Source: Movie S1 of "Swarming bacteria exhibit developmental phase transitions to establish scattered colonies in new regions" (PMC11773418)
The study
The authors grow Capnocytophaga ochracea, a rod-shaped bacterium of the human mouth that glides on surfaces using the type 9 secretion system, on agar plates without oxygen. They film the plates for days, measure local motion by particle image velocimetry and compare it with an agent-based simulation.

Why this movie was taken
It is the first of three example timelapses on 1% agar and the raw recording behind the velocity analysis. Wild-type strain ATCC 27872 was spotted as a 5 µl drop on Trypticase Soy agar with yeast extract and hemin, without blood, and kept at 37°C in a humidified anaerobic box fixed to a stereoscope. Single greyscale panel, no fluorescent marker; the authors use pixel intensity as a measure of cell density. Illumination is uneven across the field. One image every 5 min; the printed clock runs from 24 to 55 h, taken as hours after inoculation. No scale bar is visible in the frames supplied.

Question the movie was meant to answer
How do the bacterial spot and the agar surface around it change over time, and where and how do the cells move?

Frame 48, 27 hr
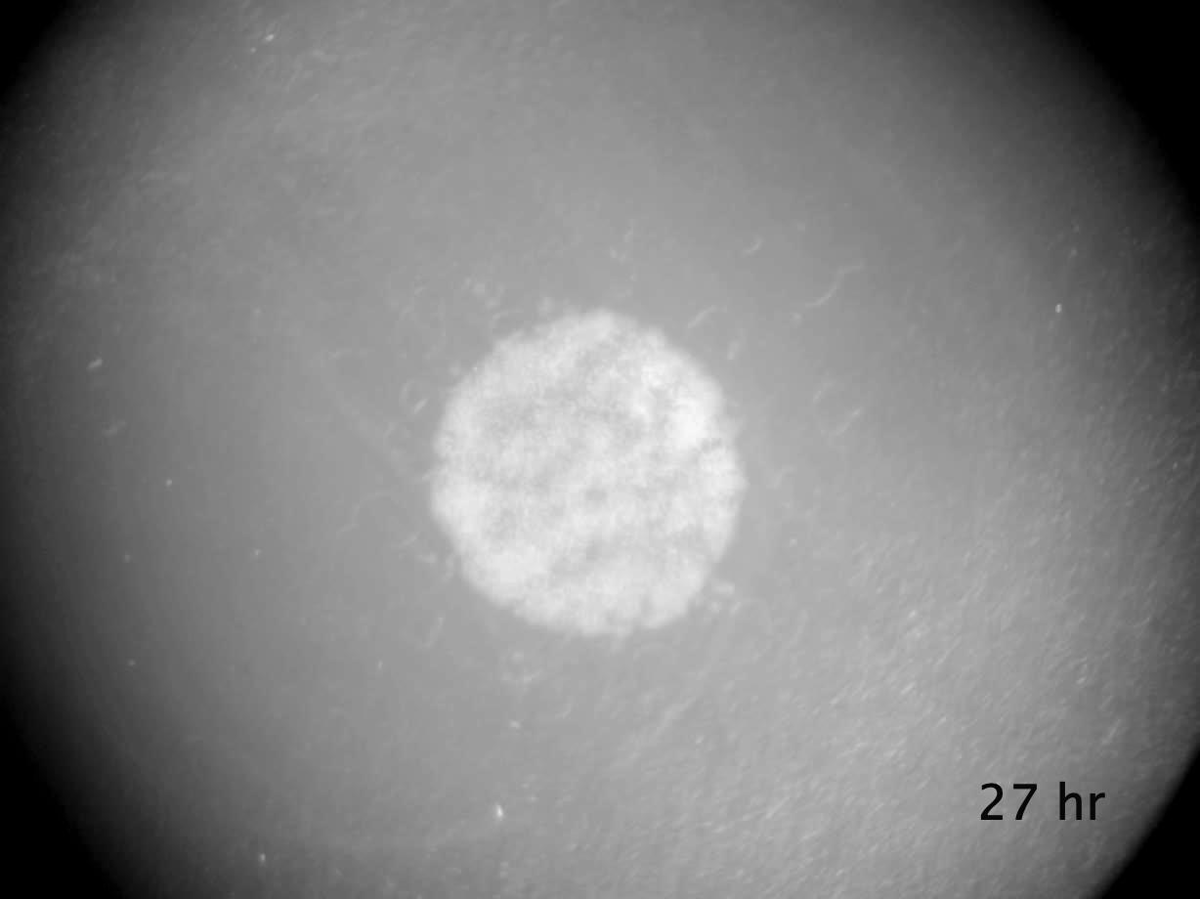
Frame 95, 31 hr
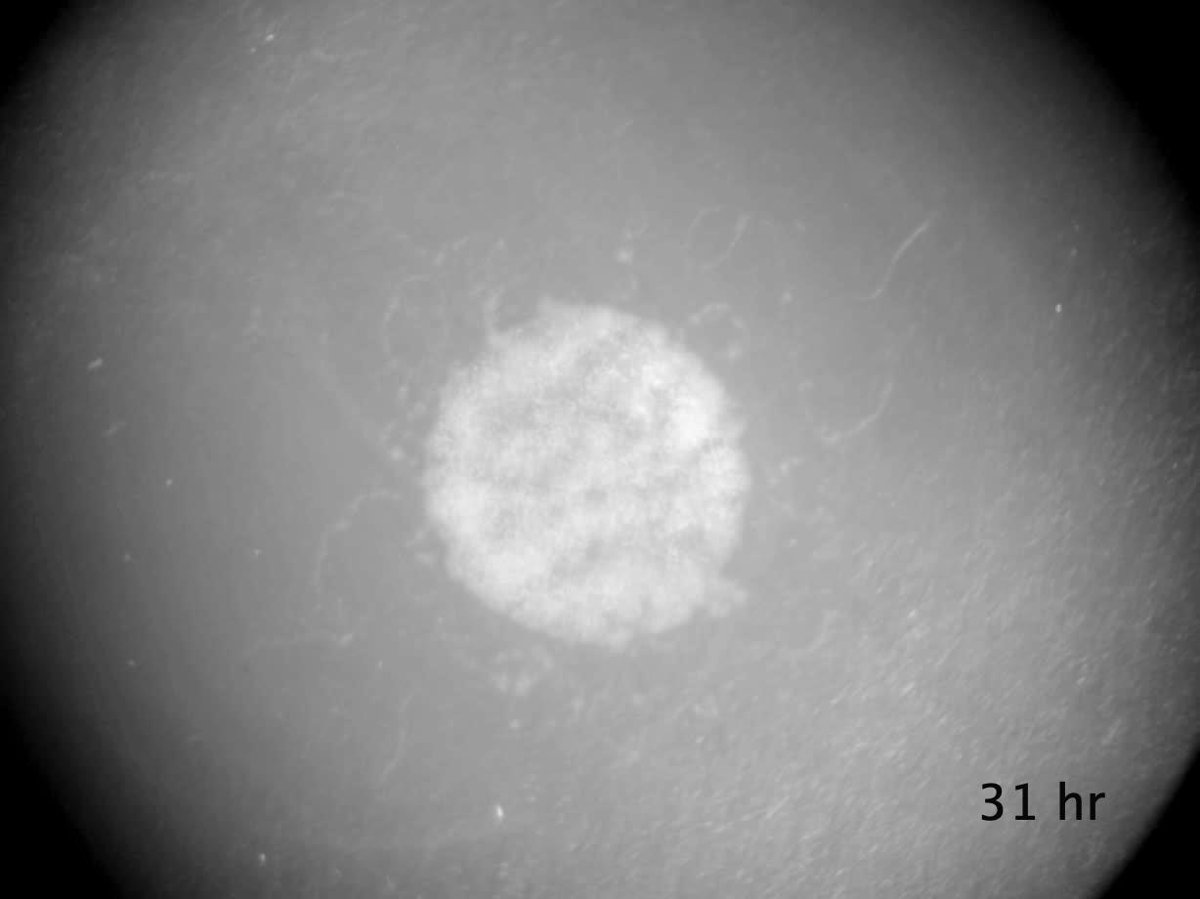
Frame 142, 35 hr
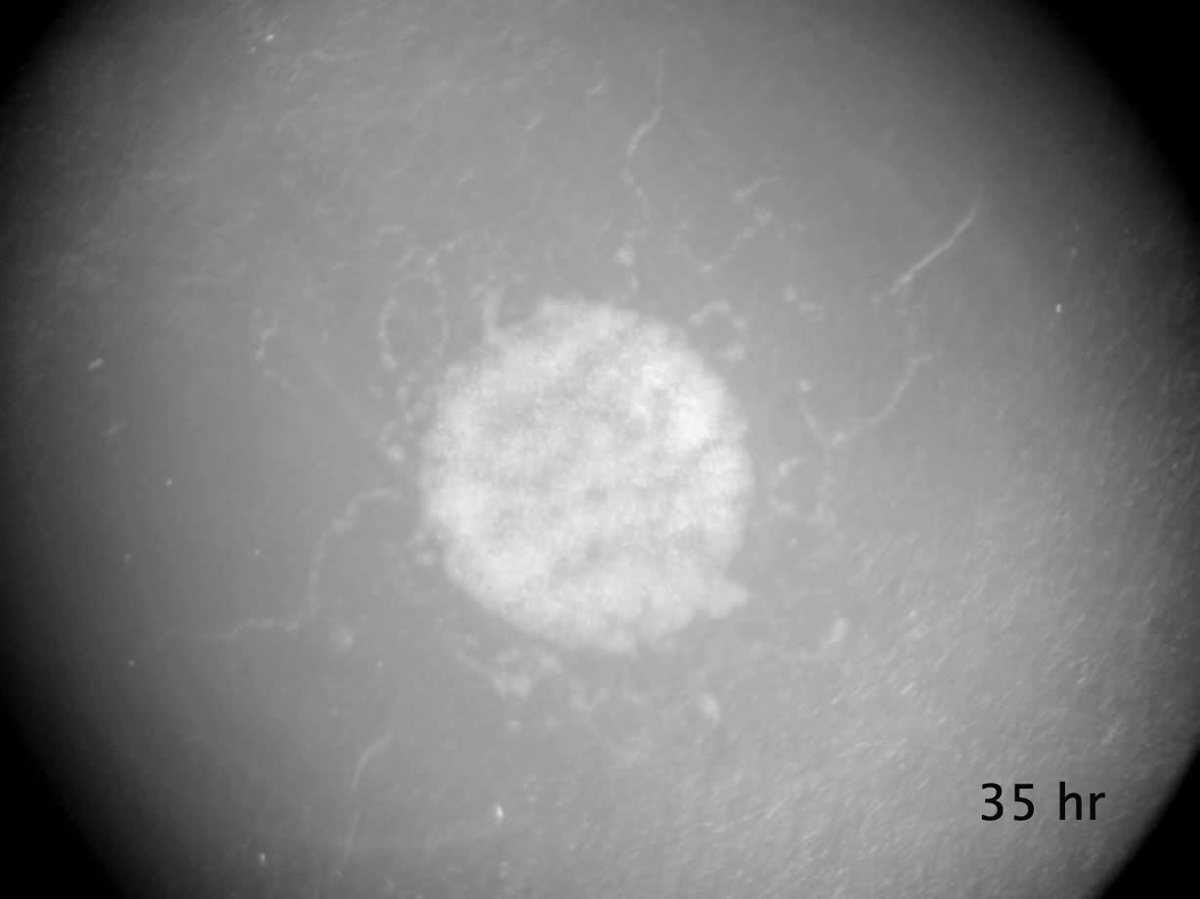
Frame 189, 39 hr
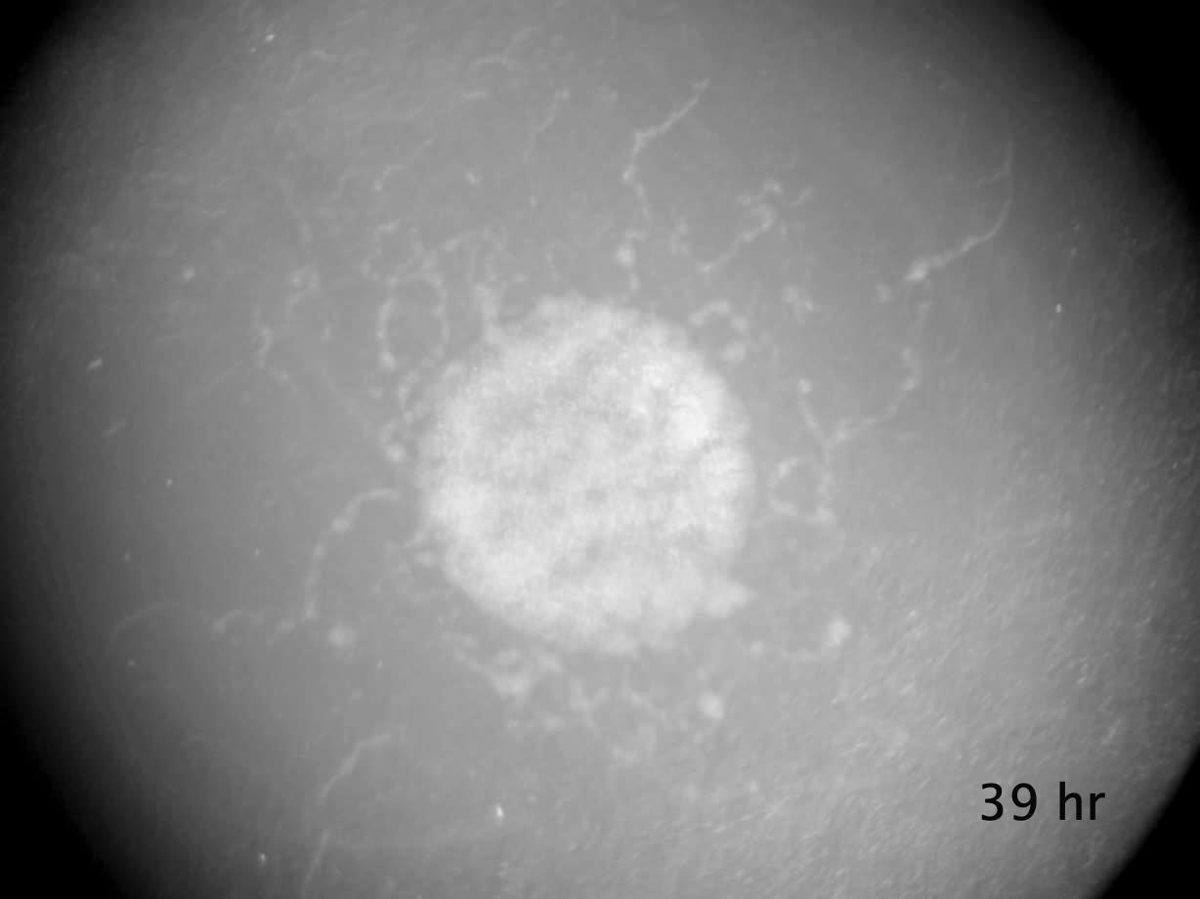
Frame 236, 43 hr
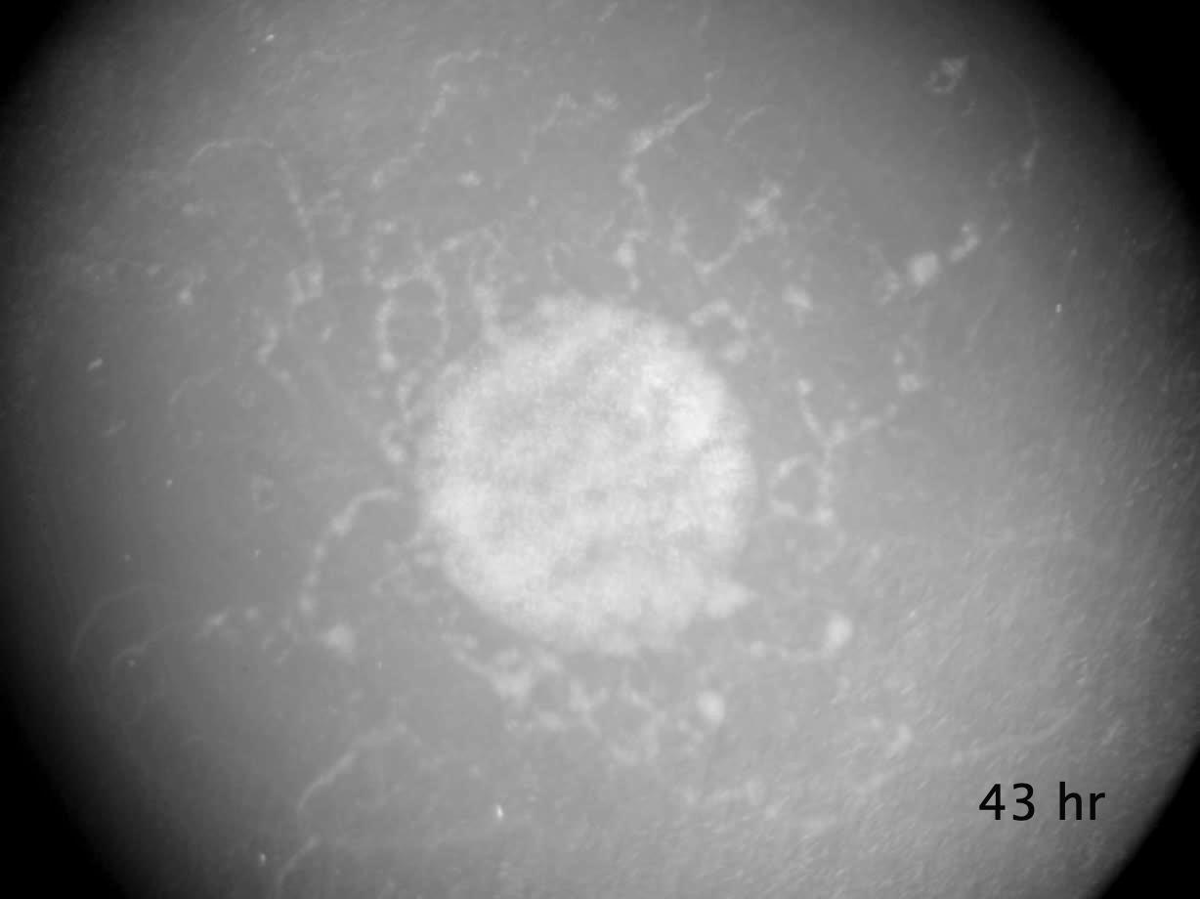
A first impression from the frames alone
A zone of stream-to-clump conversion travels outward, leaving a frozen network behind it. Seen: threads and arcs first appear near the colony (about 27-31 h), move or lengthen (27-39 h), then break into beads that thicken in place (39-47 h). The same sequence starts later farther out (43-55 h), while the inner half colony diameter goes quiet. Known: growing gliders at rising density can align and jam. Inference: local cell density or time since arrival of the sparse front sets a motile-to-jammed switch, so distance from the colony acts as a developmental clock. A nutrient, moisture or secreted-signal gradient from the colony could produce the same order. The background does not predict that motion is lost from the inside out while biomass keeps rising.

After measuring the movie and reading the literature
Motion spreads outward and leaves frozen clumps behind
Around a colony of gliding mouth bacteria, a ring of moving streams spreads outward over about a day, and the streams behind it stop and then usually go on brightening as fixed clumps, in all three filmed plates.

The cause of the arrest described here is untested: nothing was manipulated in these movies, there is no non-motile control movie, and my check of the clock idea came out mostly against it.

What is seen is clear. Capnocytophaga ochracea leaves its colony as small groups that draw out into threads and arcs and end as fixed clumps. The recording has no drift or splices that could imitate this. Counting pixels that darken over an hour, which growth alone cannot produce, gives a slanted band: activity centres on 26 h beside the colony and 47 h near the field edge, the front moving about 24 px/h and the rear about 11 px/h. One long stream can be followed into beads, its colony-side end first. Arrest is later farther out in 3 of 3 movies (rank correlation 0.83-0.86 over 44, 40 and 56 sectors), though the third movie has weaker order in arrival.

The source paper already reports this. It describes motile cells moving outward from immotile microcolonies, a slow centre by 40 h, and plots the expanding ring for all three replicates. Inside-out arrest is also known in Bacillus swarms.

The first reader's inference was that density or time since arrival sets a switch. Brightness, the proxy for density, is not sufficient: at the same hour, equally bright patches are frozen near the colony and moving farther out in 3 of 3 movies, well above imaging noise. Moreover, 120 of 140 sectors brighten more than 1.5-fold after they stop; 20 do not. The paper's own intensity-speed plots already hint that intensity does not fix speed.

Time since arrival fares only partly better. The delay is slightly less variable than brightness at arrest, and matching patches by age shrinks the radial difference in two movies. However, within rings, arrest follows independently measured arrival in only 1 of 3 movies at the main threshold; age adds almost nothing once clock time and radius are included; and a radius effect persists at matched age in 3 of 3. Clock time and radius predict motion best, which fits an arrest boundary moving outward, but does not say whether age, a colony-centred gradient or a global slowing drives it. Brightness is an imperfect density measure, and cells may move inside clumps that look fixed.

Verdict: observation confirmed and in the source paper; interpretation partly supported, with density alone disfavoured and the clock unproven. Different inoculum densities and cell-level imaging would decide.

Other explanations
1. Colony-centred nutrient, moisture or secreted-signal gradient. For: radius matters after matching brightness and time, and after matching brightness and age, in 3 of 3. Against: not manipulated; S3, with early coverage, has a weaker spread in arrival. About 35%; it is one possible driver of the boundary above.
2. Time since local arrival. For: delays of 5.7, 8.7, 8.7 h vary a little less than brightness at arrest (CV 0.54, 0.43, 0.42 against 0.70, 0.59, 0.54); age-matching shrinks the radial difference in S1 and S2. Against: a check, above; on a log scale in S1 delay (sd 0.75) is no tighter than brightness (0.75); delay depends on threshold and is shorter near the colony, partly by censoring. About 25%.
3. Fixed local density step (authors' model). For: motion falls with brightness (rho about -0.6; within rings -0.18 to -0.51), and beads may be dense below resolution. Against: matched-brightness test, 3 of 3. About 10% as sole trigger; likely a contributor.
4. Whole-plate clock. Clock time is the strongest joint predictor, so a global slowing may be superimposed. Alone it fails, because arrest is radial in 3 of 3. About 5%.
5. Artefact. Against: a check, noise bounds, local normalisation. Under 3%.
Not excluded: cells moving inside clumps whose outline is fixed.

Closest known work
Nearest: PMC11773418 (source, opened): same phenomenon, reported and plotted in three replicates; attributes slowing to density and alignment.
PMC9200279 (passages opened), Bacillus subtilis: stationary aggregates near the centre, swarming at the edge, biofilm centre growing outward, and doubt that density-driven phase separation suffices. Same order; differs in flagellar motility and a continuous swarm.
PMC7963483 (passages opened), B. subtilis: density-led swarm-to-biofilm transition under a stressor.
PMC8481357 (passages opened), Flavobacterium johnsoniae: gliding microcolonies stop after about 15 h, in microdrops, not radial.
PMC5072692 (abstract only), Paenibacillus: moving colonies become static as density rises.
Left as new: only the timing numbers and the matched-brightness test.

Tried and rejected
An arrival-age clock as the favoured cause: withdrawn after the within-ring and joint-rank tests. Ring-averaged brightness against delay: both near constant from 305 to 455 px in S1, so uninformative. Growth of delay with radius in S1: partly left-censoring. First S3 kymograph used a wrong colony centre, redone. A check failed on segmentation. Rings beyond about 500 px were not used for the matched tests because of dim, noisy light and right-censoring.

